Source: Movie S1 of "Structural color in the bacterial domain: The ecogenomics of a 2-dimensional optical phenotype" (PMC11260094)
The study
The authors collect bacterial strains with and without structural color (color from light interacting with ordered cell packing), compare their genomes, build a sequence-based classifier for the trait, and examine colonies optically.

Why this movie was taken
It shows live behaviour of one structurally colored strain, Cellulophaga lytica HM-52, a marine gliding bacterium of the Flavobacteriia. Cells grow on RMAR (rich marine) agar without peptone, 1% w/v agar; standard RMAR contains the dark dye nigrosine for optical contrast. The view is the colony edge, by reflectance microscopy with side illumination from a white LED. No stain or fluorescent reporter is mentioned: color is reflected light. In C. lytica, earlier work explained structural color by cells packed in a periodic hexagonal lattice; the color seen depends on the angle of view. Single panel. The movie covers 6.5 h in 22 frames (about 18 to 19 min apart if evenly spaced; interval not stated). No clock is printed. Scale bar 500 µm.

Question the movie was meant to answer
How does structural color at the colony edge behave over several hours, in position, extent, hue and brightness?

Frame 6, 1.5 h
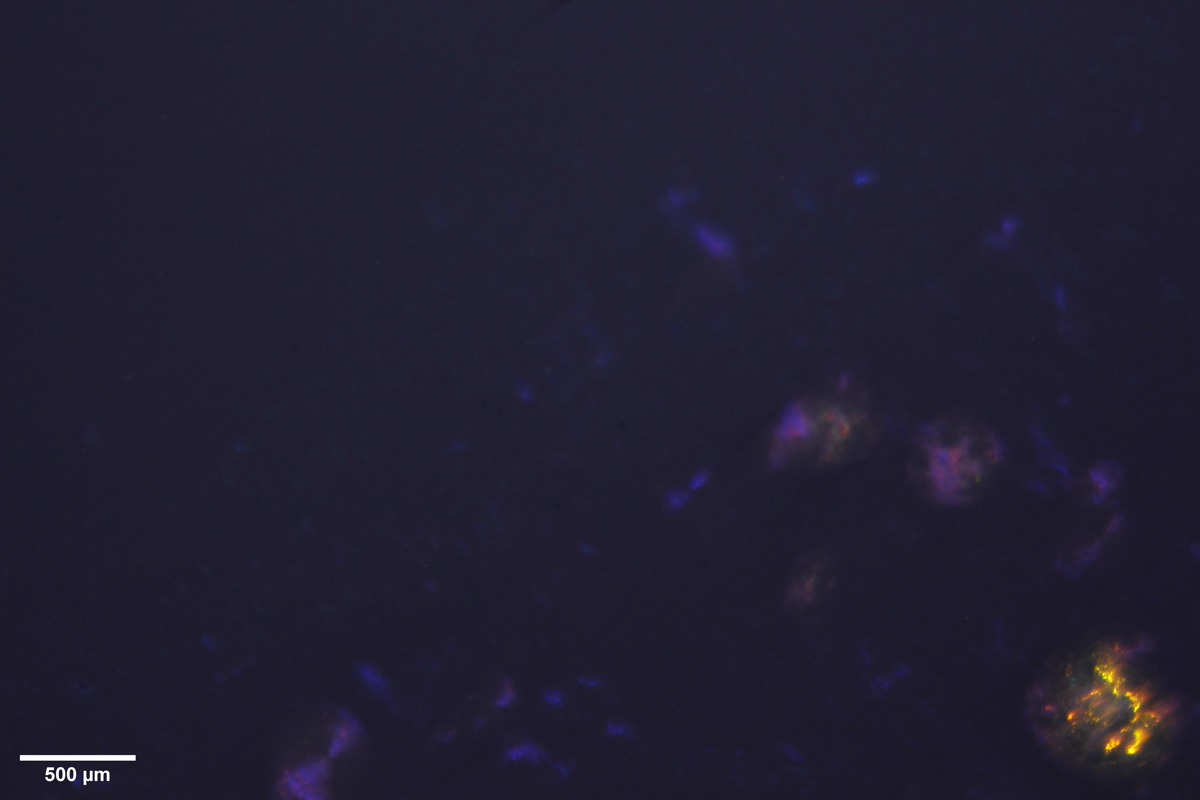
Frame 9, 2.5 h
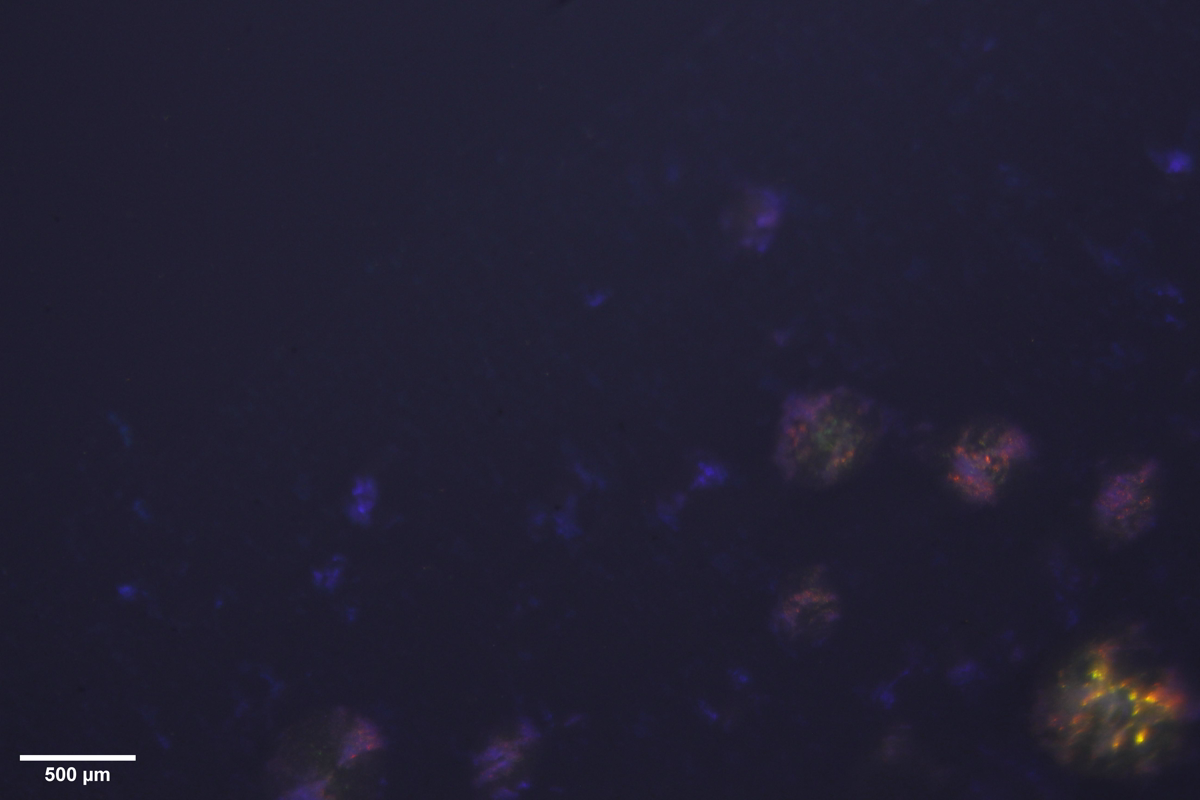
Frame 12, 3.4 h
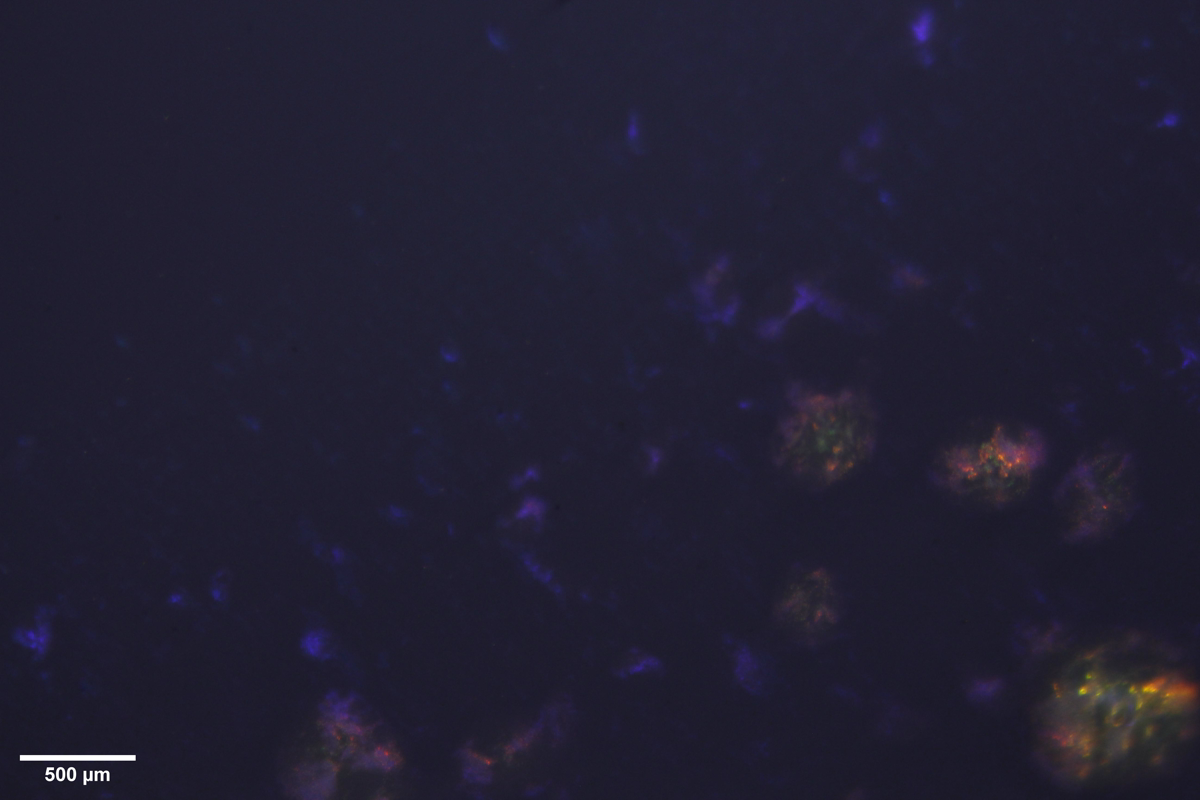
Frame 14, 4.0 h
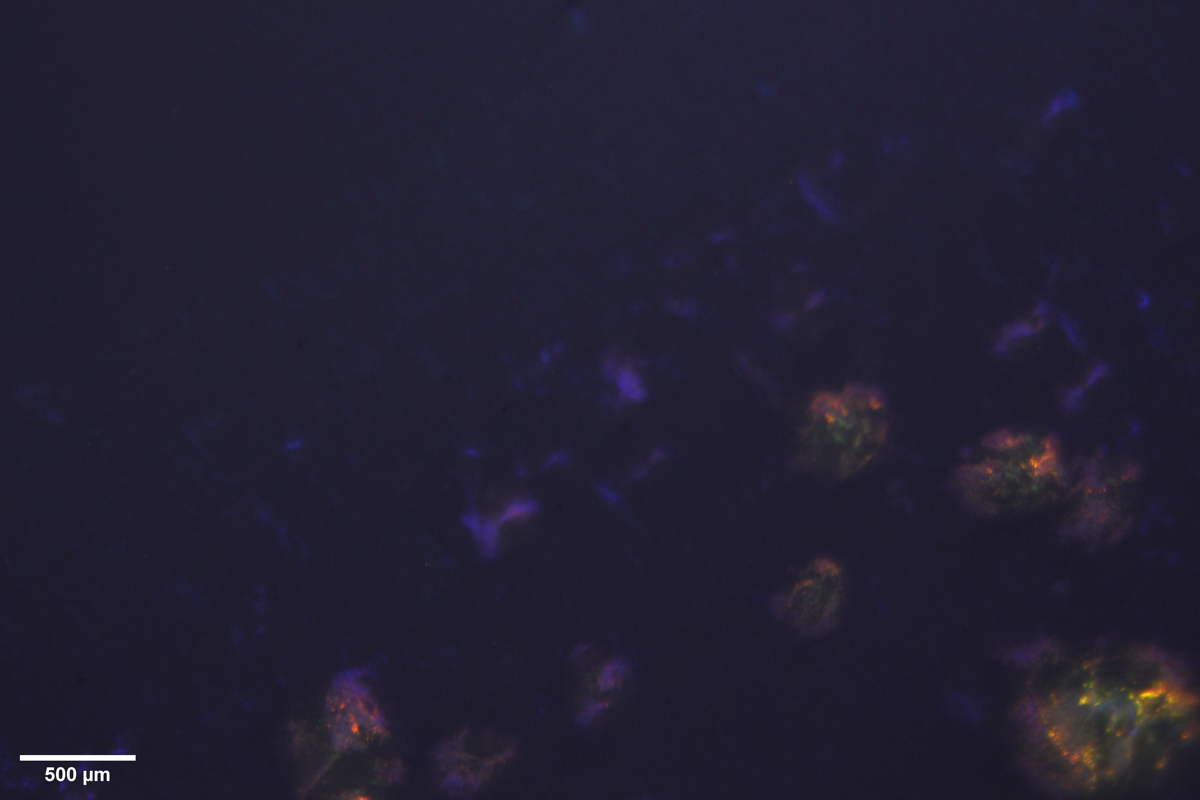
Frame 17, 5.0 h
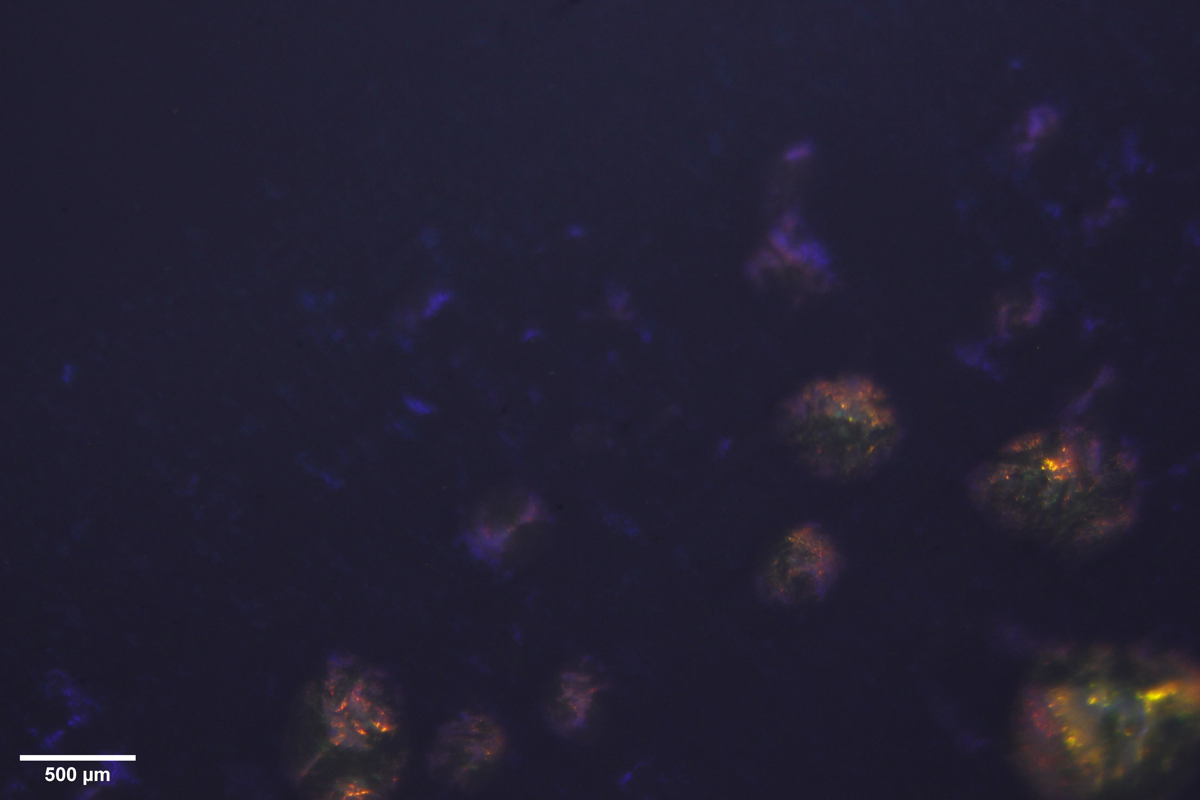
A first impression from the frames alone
Young patches show a two-lobed bow-tie along a shared axis, which in two patches later thins to a fine line across a dim disc. Frames: several separate clusters show two lobes joined at a waist on roughly the same diagonal. The lower patch keeps a thin straight line near that axis around frames 15-18, and the former V-shaped cluster ends as a disc crossed by one narrow strand. Inference: rods arranged concentrically around a centre would give such a highlight under a fixed side lamp, as circularly brushed metal or a record does. Thinning could mean the curved order becomes more precise as the patch matures. This would make each patch a +1 orientational defect, possibly a gliding vortex, though no rotation is resolved. A few elongated foci lie on other axes, so the pattern is not universal.

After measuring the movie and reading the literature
Colored bacterial discs light up as bow-ties
At the edge of one colony of gliding bacteria, 9 of 11 lasting two-winged bright spots point along the same diagonal, as highlights on a side-lit vinyl record would, which suggests (but does not prove) that the cells there are arranged around a centre.

Tests that would settle this are missing: nobody turned the lamp, its direction is unrecorded, and single cells are not resolved. What follows is a strong pattern with an inferred cause.

Gliding bacteria of this species pack like pencils in a box, and such a stack throws color to the camera only at the right angle to the lamp. A side-lit colony is therefore partly a map of cell direction. The first reader saw young colored patches shaped like bow-ties on one diagonal and guessed that cells circle a centre.

The bow-ties are real and striking in enlarged crops. A shape test that accepts every angle, and separates synthetic bow-ties from straight streaks, found 12 tracks lasting two or more frames. Ten lie at 30-60°, where two are expected, and none at 120-150°; one site is counted twice, so 9 of 11 sites. Counting one-frame shapes, the share falls to 20 of 50, and a looser detector shows no net axis over all its sites. The rule holds for lasting bow-ties, not for all patches. In two of five inspected sites the dark quadrants hold a weak grey glow, so a disc shines only in two wedges; in three it is barely there.

The thinning is weak. In the lower patch one lobe shrinks from about 55° to 15-21° while its partner widens; the second patch keeps two lobes to the end. Growing precision of order is not supported, and the line may be a crease.

Bow-ties alone cannot tell circles from spokes. Blue streaks in the surrounding film run mainly at 120-160°, perpendicular to the bow-ties. If cells lie along their streaks, cells in the wedges are tangential: circles. But streaks also follow the apparent colony advance, and texture inside the lobes looks radial, though lobe edges could produce that. I put circles at 55%, spokes at 25%, two-lobed clusters set by the front at 15%. Rotation was not measured.

The source paper describes only formation and rearrangement of color. Its Fig. S6a shows a similar hourglass in Marinobacter, uncommented; Figs 1 and 4 show no such discs in C. lytica. The optical rule was shown in C. lytica by rotating the sample (PMC12376047), and circular 'vortex' patterns were reported at Flavobacterium IR1 edges (PMC12758843). I did not find the two joined, though papers were read by keyword only. This is a new case of a known kind. Turning the lamp by 90° should turn every bow-tie by 90°; knowing its direction would separate circles from spokes.

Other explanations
1. Radial (aster) order, lamp azimuth near 135°: about 25%. Gives an identical bow-tie. For: radial texture within lobes; grey film ridges near 20-60° could be relief lit from 135°. Against: film streaks at 135-140° would then be bright at the wrong orientation.
2. Material two-lobed clusters whose axis follows the colony front (also about 45° by eye): about 15%. For: front and axis are parallel, lamp not rotated, and 3 of 5 sites show hardly any disc. Against: pointed waists, dim disc in A and B, and an axis that mostly holds while lobes change.
3. Dome glint or shading: about 4%. Against: two-sided, similar color in both lobes, waist at the centre.
4. Camera, compression or detector artefact: under 1%. Against: axis is not 0/90°; lasting at separate sites; controls passed.
5. For patch A's late line alone, a crease or domain boundary instead of a narrowed highlight: about 50%.

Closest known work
NEAREST: PMC12376047 (opened by keyword): C. lytica color is bright only where cells lie perpendicular to the light; monoculture domains about 100 µm wide are randomly oriented, co-culture is radial at colony scale. Same species and optical rule. Left as new: sub-millimetre bow-ties with a shared axis, in monoculture, forming over hours.
PMC12758843 (opened by keyword): Flavobacterium IR1 colony edges form circular 'vortex' patterns over 1 h under coaxial light, absent in a moeA mutant. Same place and perhaps structure; differs in species and lighting; no bow-tie in the passages read.
PMC4730217 (opened by keyword): C. lytica hexagonal packing in domains, sharp orientation changes; no concentric discs in passages read.
PMC7276552 (opened by keyword): IR1, only domains at the right in-plane orientation contribute to recorded scatter.
PMC3531331 (opened) and PMC7784876 (opened): no match for vortex, swirl or circular terms.
PMC8481357 (abstract opening only): F. johnsoniae gliding microcolonies merge; no optics in the opening seen.

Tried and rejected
First harmonic map reported mirrored angles (sign of the harmonic) and lacked a waist test, so it was dropped; a check returned nothing and a check failed on a missing module. Net axis over all loosely detected sites is null at 20 and 32 px (R 0.01, 0.05), because streaks near 105-165° are counted too; the flare test separates them only in lasting sites (unflared sites of any duration also favored 30-60°, 13 of 29, with 8 at 120-150°). Texture inside discs did not decide between circles and spokes and leaned radial in lobes. Background gradient (toward 77-107°) did not reveal the lamp. Film texture in empty upper-left was weak and unstable in most frames. Grey film features near 20-60° fit either unlit cell streams or relief. No rotation measurement was attempted, as 18 min between frames is too coarse.

